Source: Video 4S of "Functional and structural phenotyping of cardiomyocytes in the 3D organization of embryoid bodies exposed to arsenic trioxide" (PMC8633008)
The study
The authors differentiate R1 mouse embryonic stem cells, as embryoid bodies, into perinatal-like cardiomyocytes, expose them to arsenic trioxide (ATO) at 0.1, 0.5 or 1.0 µM, and measure contraction, sarcomere organisation, cell shape and gap junctions.

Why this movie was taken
It is the 1.0 µM ATO example of the contraction assay; companion videos show control, 0.1 and 0.5 µM samples. ATO was added on day 15 of differentiation and left for 72 h, to day 18. Embryoid bodies on gelatin-coated glass-bottom dishes were filmed live at 37 °C and 5% CO2 in a Nikon BioStation IM. A single greyscale view with no fluorescent marker; embryoid bodies contain other cell types besides cardiomyocytes. For analysis, 12 markers were placed on cardiomyocytes in the first video frame of each recording and tracked. No clock or scale bar is visible in the frames supplied; frame interval and pixel size are not given. The file holds 615 frames, only about 291 distinct, so many are repeats.

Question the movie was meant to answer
How does the tissue move after 72 h in 1.0 µM ATO, where, how often and how far?

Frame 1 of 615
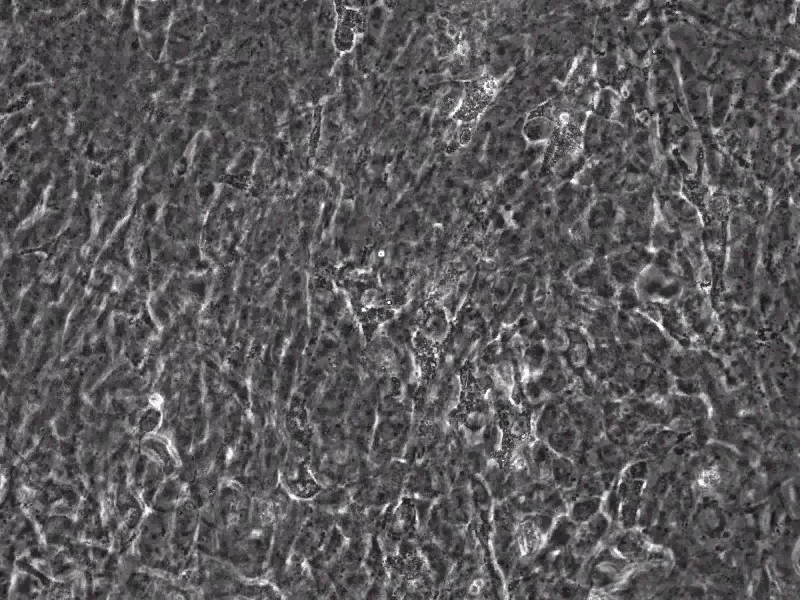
The tissue is the spread outgrowth of an embryoid body, a confluent mix of stem-cell-derived cardiomyocytes and other cell types, after 72 h in 1.0 µM arsenic trioxide. In beating tissue of this kind, spontaneously depolarising cells set the rhythm. Each action potential admits calcium, which triggers further release from the sarcoplasmic reticulum, and sarcomeres shorten until calcium is pumped away. Gap junctions pass the excitation between myocytes, while adhesions transmit the pull, so non-muscle neighbours can be dragged passively. Arsenic is known from other work to reduce hERG potassium current, disturb calcium handling and cause oxidative stress. It could therefore alter rhythm, force or coupling, and the movie tests what motion remains.

The sheet is still continuous and attached, with no broad gaps, so this dose has not destroyed it. Many cells, including those in the region chosen for the close-up, are elongated and share a rough alignment, which would favour shortening along a common axis; elsewhere cells are more polygonal. Scattered refractile, rounded bodies and granular patches may be dying or loosely attached cells, but these also occur in untreated embryoid bodies. Without a marker, shape alone cannot identify cardiomyocytes, and one frame cannot show whether the tissue is relaxed, contracting or quiescent.

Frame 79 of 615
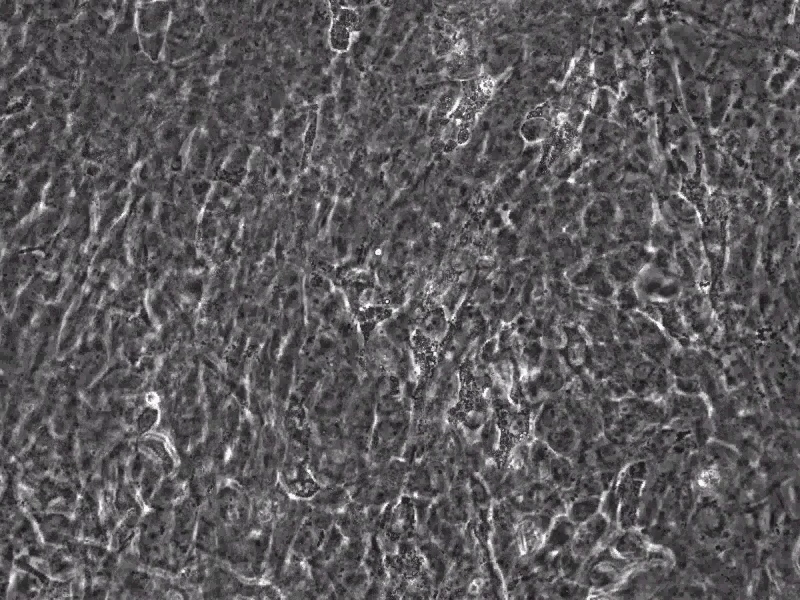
The myocytes are probably still beating, and often, after 72 h in 1.0 µM arsenic trioxide: the tissue around the refractile body in the aligned, elongated region is pulled away from the polygonal region on the opposite side and springs back at least eleven times between frames 1 and 79. The body shifts by up to about a third of its own width, and the elongated cells beside it move as far. It also alternates between a filled and a ring-like appearance, suggesting that the surface may tilt or rise slightly.

The polygonal region moves too, over a smaller distance and often while the elongated cells lie at rest, so it probably contains contracting myocytes of its own that fire at a different moment. Only the far margin beyond it stays almost in place, which rules out stage drift, since that would carry all cells together.

No cell changes neighbours, detaches or migrates, as expected if brief sarcomere shortening pulls on an elastic, adherent sheet. The refractile body is probably a passive passenger. Without the control, arsenic cannot be credited with any of this.

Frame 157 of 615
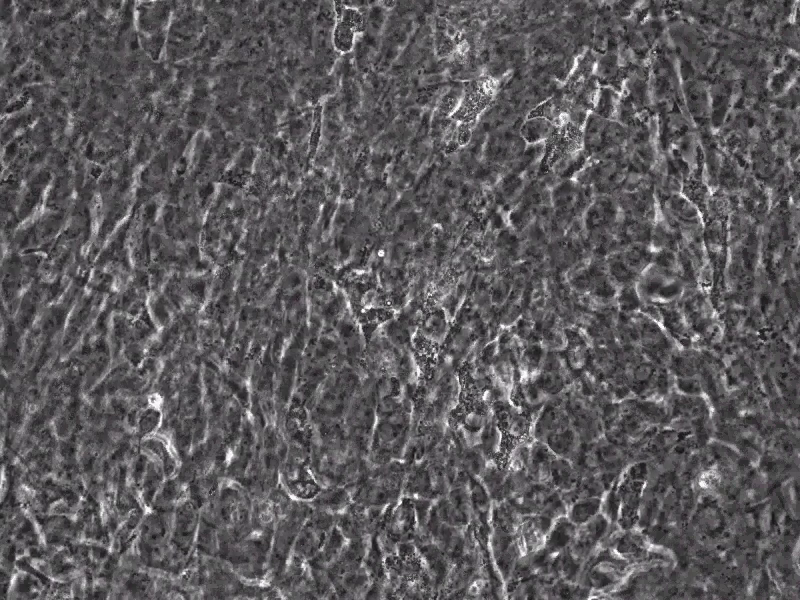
The myocytes keep beating: the refractile body and the elongated cells around it are pulled away from the polygonal region and recoil at least nine more times, and at 157 they are back in the relaxed position. Landmarks in the middle of the sheet and a cell outline well above the body move in the same general direction, so the moving area is wider than the tissue around the body. The polygonal region also keeps moving, with about as many excursions; it is still displaced at 155, when the elongated cells are already at rest, and relaxes by 157. The two ends of the sheet therefore contract at different moments.

The displacement runs more across the elongated cells than along them. This weakens my suggestion that they shorten along their shared axis; they are probably dragged, at least partly, by myocytes elsewhere. Shared direction fits mechanical linkage, but cannot show that gap junctions still conduct. Recovery without lasting rearrangement indicates that adhesions hold. The images come too few per beat for a rate to be read by eye.

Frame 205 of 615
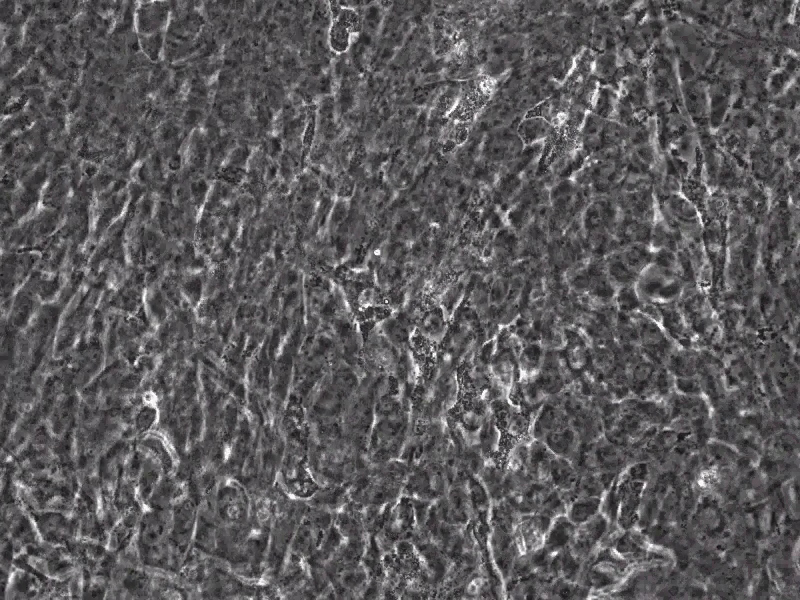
The tissue beats throughout the interval. The refractile body and elongated cells are pulled away from the polygonal region and return at least eight times, at 161, 165, 169, 175, 191, 195, 201 and 205. Between these pulls they come back to the same place, which supports that position as rest and the pull away from the polygonal region as contraction.

From 177 to 189 the elongated cells lie close to rest, yet the sheet is not quiet: the upper middle and the polygonal region contract together at 179, 183 and 187. What looks like a pause is therefore probably a run of images that happen to catch the elongated cells between beats. The two groups of myocytes do not peak together, as a conduction delay, or separate pacemakers, would produce.

At 205 the displacement is about equally large among the elongated cells and in the upper middle, smaller through the middle of the sheet and small in the polygonal region. Adherent neighbours probably absorb the strain between. Neither a true rate nor an arsenic-induced arrhythmia can be inferred.

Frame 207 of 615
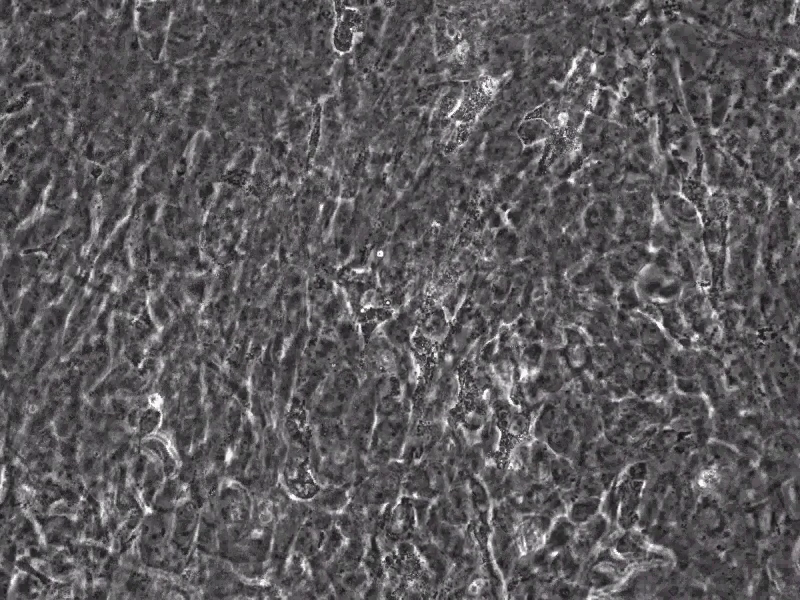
The myocytes are probably relaxing: the refractile body and elongated cells swing back toward the polygonal region, into the resting position, within only two file frames. Calcium is presumably being pumped back into the sarcoplasmic reticulum and out of the cells, letting cross-bridges detach while the stretched, adherent tissue recoils. The body changes from ring-like to filled as it moves, again hinting at a small change in height.

The recoil is slightly largest among the outermost elongated cells and just as large in the upper middle of the sheet, about half as large or less in the middle, and negligible in the polygonal region. The inner margin of that region, facing the elongated cells, meanwhile shifts further inward to the polygonal cells, as it would at the start of their own contraction. Relaxation of one part and contraction of another thus overlap. The contractile source cannot be placed among the outer cells alone. Some cells above the body also shift along their long axis, so the movement is not purely crosswise.

Such a quick reversal means that widely spaced views miss whole beats.

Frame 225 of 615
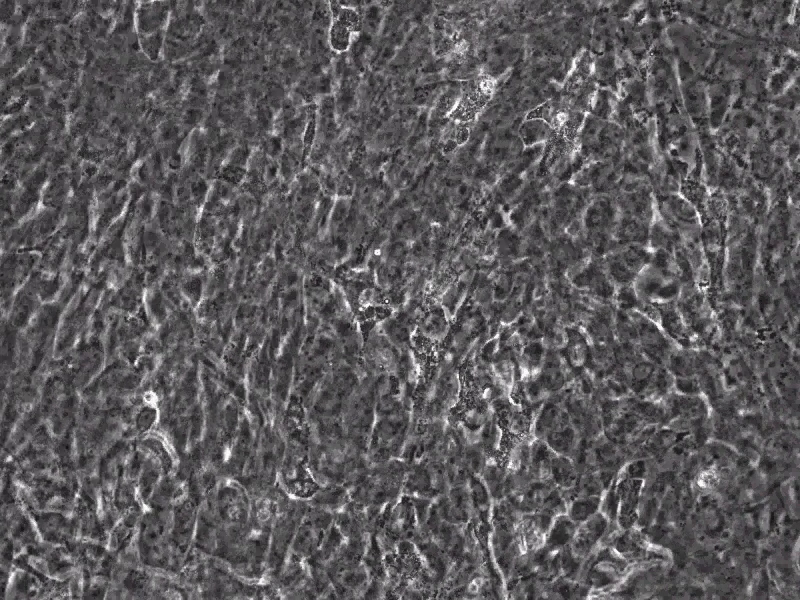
The myocytes go on beating without a clear pause. The elongated cells are near rest at 207 and 209, but at 211 the upper middle of the sheet and the polygonal region contract while the elongated cells shift only a little. By 213 the elongated cells are at rest, at 215 they are pulled away from the polygonal region by about half their full reach, at 217 they are back, at 219 they are displaced by rather more, and after another return the whole sheet is displaced at 225. Each excursion probably follows a new calcium release, and elastic recoil restores the sheet.

The elongated cells and the upper middle can thus move separately, at 215 and 211, or together, at 225. Their peaks do not coincide in every image, as expected if excitation reaches them at different moments or from different pacemakers. The smaller excursions at 215 and 219 may simply be full beats caught partway, so their size says little about force.

At 225 the displacement is large among the elongated cells and in the upper middle, less than half as large in the middle of the sheet and smaller still in the polygonal region.

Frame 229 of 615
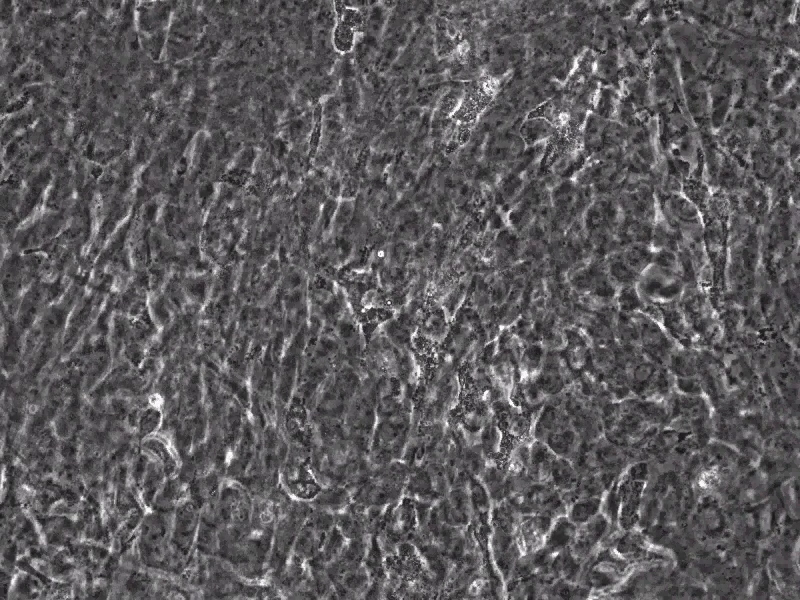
The myocytes are probably relaxing again after the beat at 225, a few file frames after the one at 219. The refractile body and the elongated cells move back toward the polygonal region, covering most of the distance by 227 and a little more by 229. A fast recoil that slows suits falling calcium and cross-bridge detachment, with the stretched sheet losing its elastic drive as it nears rest, although only three separate images cover this recoil.

The outermost elongated cells and the upper middle travel slightly farther than the body, and the middle of the sheet about half as far. The polygonal region takes part this time: its inner margin moves nearly as far as the body, in the opposite direction across the sheet, and its centre about a third as far. Both sides therefore release at once, the elongated cells moving in and the inner polygonal margin moving out, so the polygonal region probably contains myocytes that had also shortened.

The body loses its ring, and outlines among the elongated cells change contrast together, so the patch probably changes height or thickness, as shortening myocytes could cause.

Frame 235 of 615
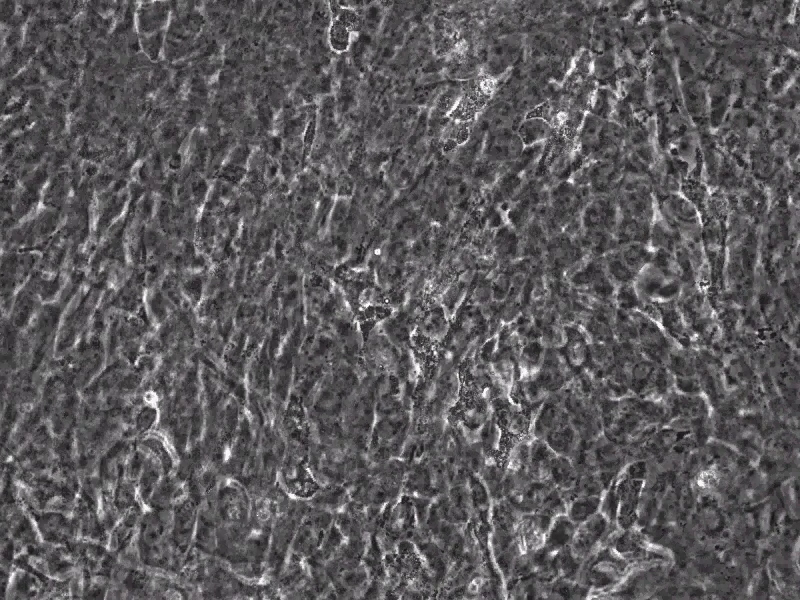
The myocytes probably complete one more brief beat and start another. The refractile body and elongated cells swing away from the polygonal region by 231, are almost back by 232, and have moved away again by 235. With the excursions at 215, 219 and 225, this looks like continuing, closely spaced beating. Each excursion probably reflects a fresh calcium release and sarcomere shortening, with calcium removal and elastic recoil between them.

The outer elongated cells travel slightly farther than the body and the middle of the sheet about half as far. The outline well above the body shifts the same way, so the pull reaches beyond the close-up. By 235 the upper middle has moved farther than the body, and the inner margin of the polygonal region has been drawn toward the polygonal cells by most of the body's distance. The whole sheet is therefore shortening in this image, at both ends. The repeated pattern fits intact mechanical links, although it does not locate a pacemaker.

The reversal between 231 and 232 shows that an excursion can vanish from one image to the next, so beats last hardly longer than the gap between images and no reliable rate can be read.

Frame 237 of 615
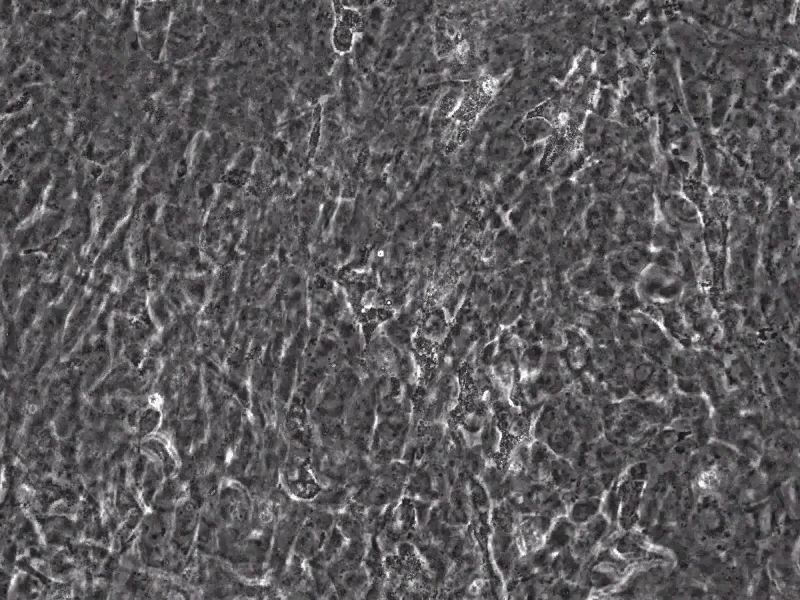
The myocytes are probably relaxing at the end of the beat under way at 235. The refractile body and elongated cells return toward the polygonal region almost entirely within one file step, then hardly move by 237, and the body again loses its ring. Calcium removal and cross-bridge detachment presumably let the stretched sheet recoil, though the sampling is too coarse to show how fast this is.

The outlines just above the body, and those farther up among the elongated cells, travel about as far as it does, partly along the cells' long axis; the outermost cells and the upper middle of the sheet travel slightly farther, and the middle little more than half as far. The inner margin of the polygonal region moves back out from the polygonal cells by most of the body's distance, while the polygonal centre moves less than half as far. The elongated cells thus recoil almost as one sheet, with no local peak beside the body, which fits either shared shortening or passive dragging. The release of the inner polygonal margin in the same image supports a second contracting group there. The arsenic effect cannot be judged without the control.

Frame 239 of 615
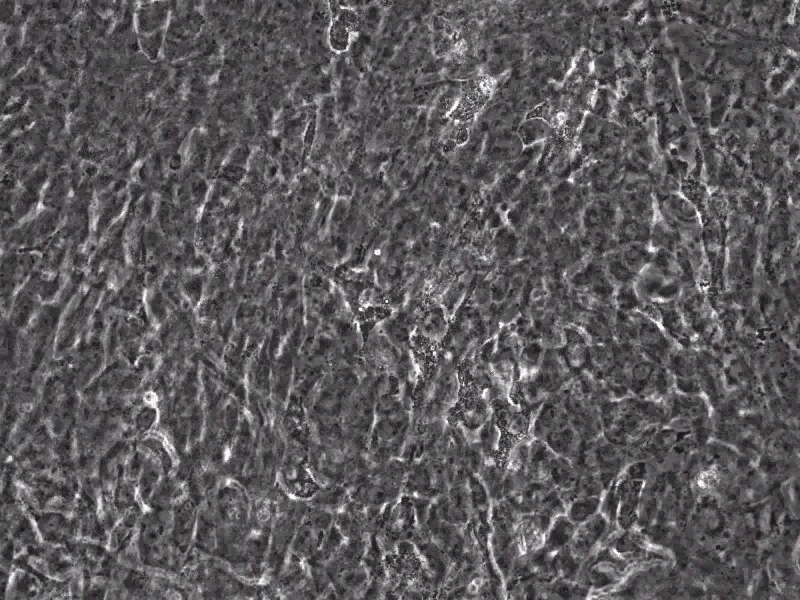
The myocytes have probably fired again: by 239, one separate image after the sheet settled, the refractile body and elongated cells are displaced away from the polygonal region, and the body is ring-like again. A new calcium release and round of sarcomere shortening is the likely cause, so the excursions at 219, 225, 231, 235 and 239 look like sustained beating. The apparently closer spacing is not evidence of acceleration, because each beat is caught in only one or two images.

Outlines on the outer side and just above the body travel about as far as it does, the outermost cells and the upper middle slightly farther, a junction below the body a little over half as far, and the middle of the sheet about half. The polygonal centre moves about a quarter as far and its inner margin about half. Contraction therefore follows nearly the same map as the recoil at 237 among the elongated cells, which points to the same myocytes and linkages being engaged. An even displacement over so many cells does not say which of them are shortening; they could be carried by a source beyond the view.

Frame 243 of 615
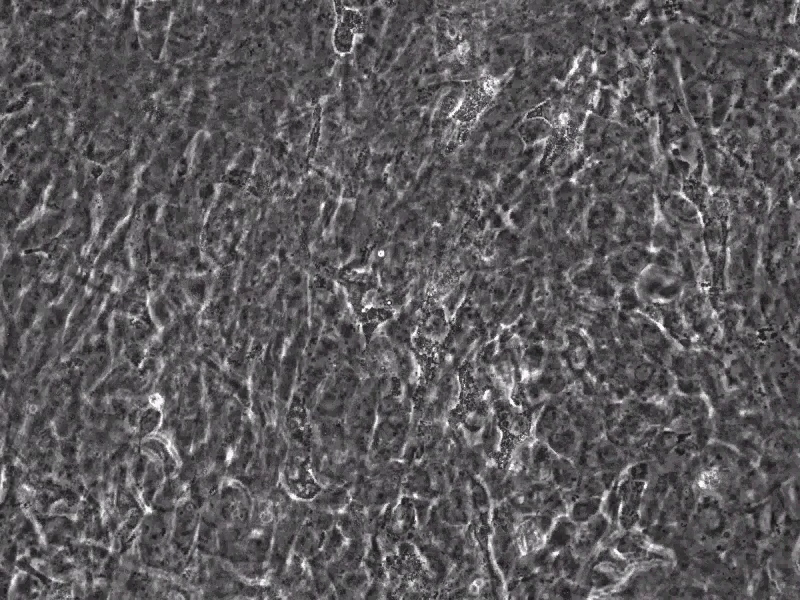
The myocytes have probably relaxed from the beat seen at 239. By 243 the refractile body and the elongated cells have moved back toward the polygonal region, into the resting position, and the body is filled again. Calcium removal and cross-bridge detachment, followed by elastic recoil, remain the likely explanation. Frame 241 repeats 239, so 243 is the very next separate image; a still briefer beat between them cannot be excluded.

The outlines just above the body and the small ring in the outer cells again travel about as far as the body, partly along the cells' long axis. The upper middle of the sheet travels slightly farther, the middle of the sheet half to two-thirds as far, and the junction below the body a little over half. The inner margin of the polygonal region moves less than half as far as the body, and its centre about a quarter. The elongated cells thus recoil together, as they did at 237, so the map is stable from beat to beat and the mechanical links among them appear intact.

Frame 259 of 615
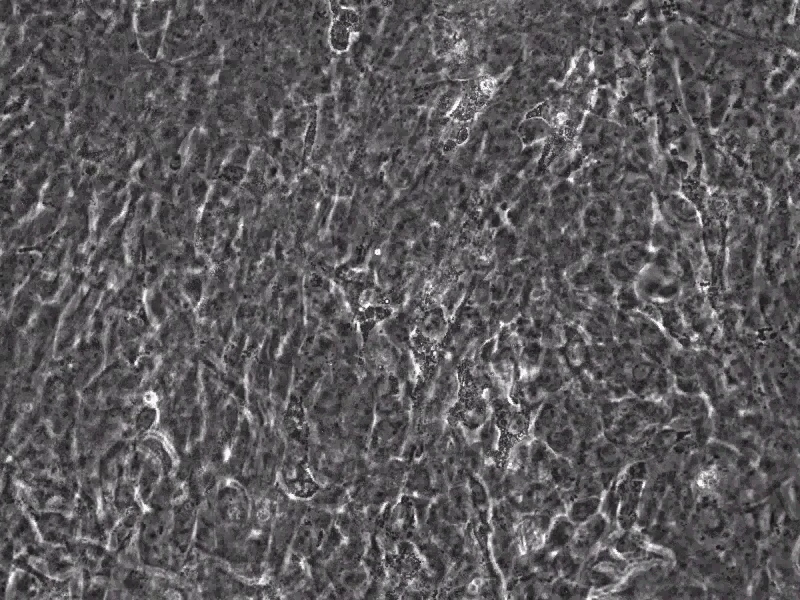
The myocytes probably complete two beats and are caught in a third. The refractile body and elongated cells swing away from the polygonal region at 251, 255 and 259, returning toward rest between them. Before that, while the elongated cells lie near rest or shift only partway, the upper middle of the sheet and the polygonal region contract at 245 and 249, and they do so again at 253. The sheet is therefore never quiet for long; its two parts often move at different moments. Calcium release and sarcomere shortening presumably drive each swing, with calcium removal and recoil between.

At both 251 and 259 the body becomes ring-like, a short hooked outline appears just above it and the same bright spot emerges among the outermost cells. Such repeatable deformation suggests that each excitation recruits a similar set of myocytes, through linkages that hold from beat to beat.

At 259 the small ring in the outer cells moves about as far as the body, the middle of the sheet about half as far, the inner margin of the polygonal region nearly half, and its centre about a quarter. The unequal timing could come from a conduction delay or from separate pacemakers.

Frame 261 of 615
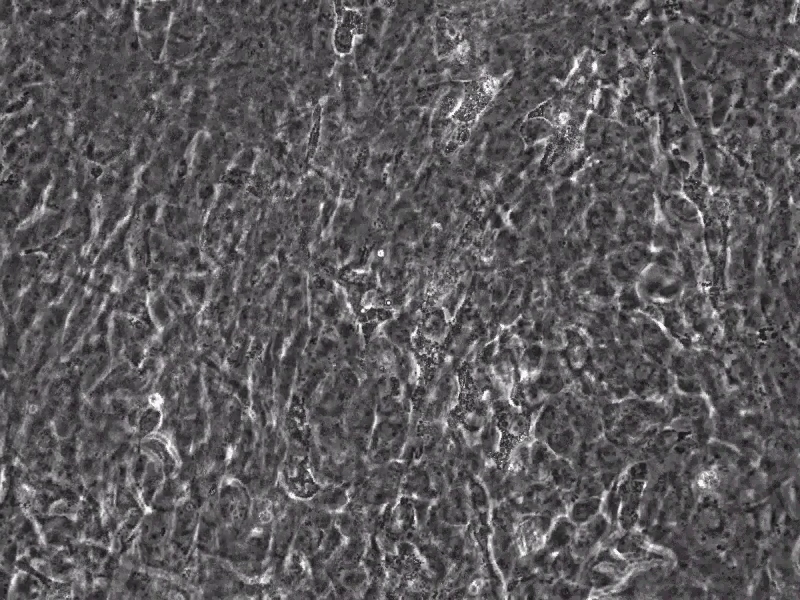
The myocytes have probably relaxed from the beat caught at 259. The refractile body and elongated cells swing back toward the polygonal region, with nearly all of the return done by 260 and little left by 261. Calcium removal and cross-bridge detachment presumably release the stretched sheet, which recoils until its elastic drive runs out. The abrupt first step may partly reflect repeated frames.

The small ring in the outer cells and the upper middle travel slightly farther than the body, the middle of the sheet about half as far, and a junction between cells just below the body about 60% as far. The polygonal centre moves about a quarter and its inner margin about 40% as far. Contraction and recoil therefore follow a similar map, and the tissue below may be stiffer, better anchored or poorer in myocytes.

The ring-like look, hooked outline and bright spot among the outermost cells fade or change together, supporting my view that they mark the shortened state. Their repeated reversal fits an elastic sheet, but does not measure arsenic's effect.

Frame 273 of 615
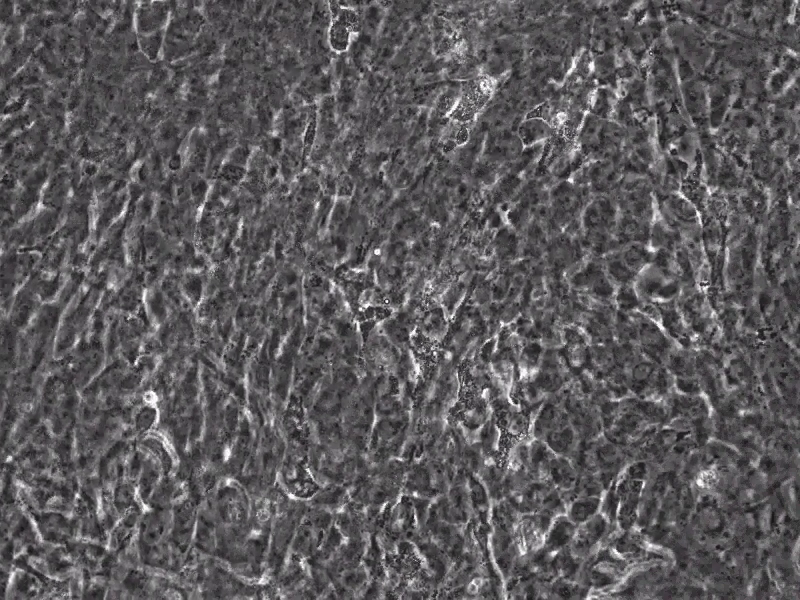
The myocytes probably fire three times in quick succession. The refractile body and elongated cells swing away from the polygonal region at 263, are back at rest by 267, move out again at 269, return by 271, and are displaced once more at 273. Each swing presumably reflects calcium release and sarcomere shortening, with calcium removal and recoil between. The excursion at 269 covers about two-thirds of the others, so it may be a weaker beat or one caught partway.

These excursions are spaced much like those from 225 to 259, so beating continues at a similar pace. At 267, when the elongated cells are at rest, the polygonal region is contracted, so its myocytes again peak at another moment.

The body's ring and the hooked outline reappear in the displaced state. At 273 the outline at the upper edge moves nearly as far as the body, the upper middle slightly farther, and the middle and the junction below somewhat more than half. Contraction pulls strongly on tissue up to the edge of view, and its source could lie outside it.

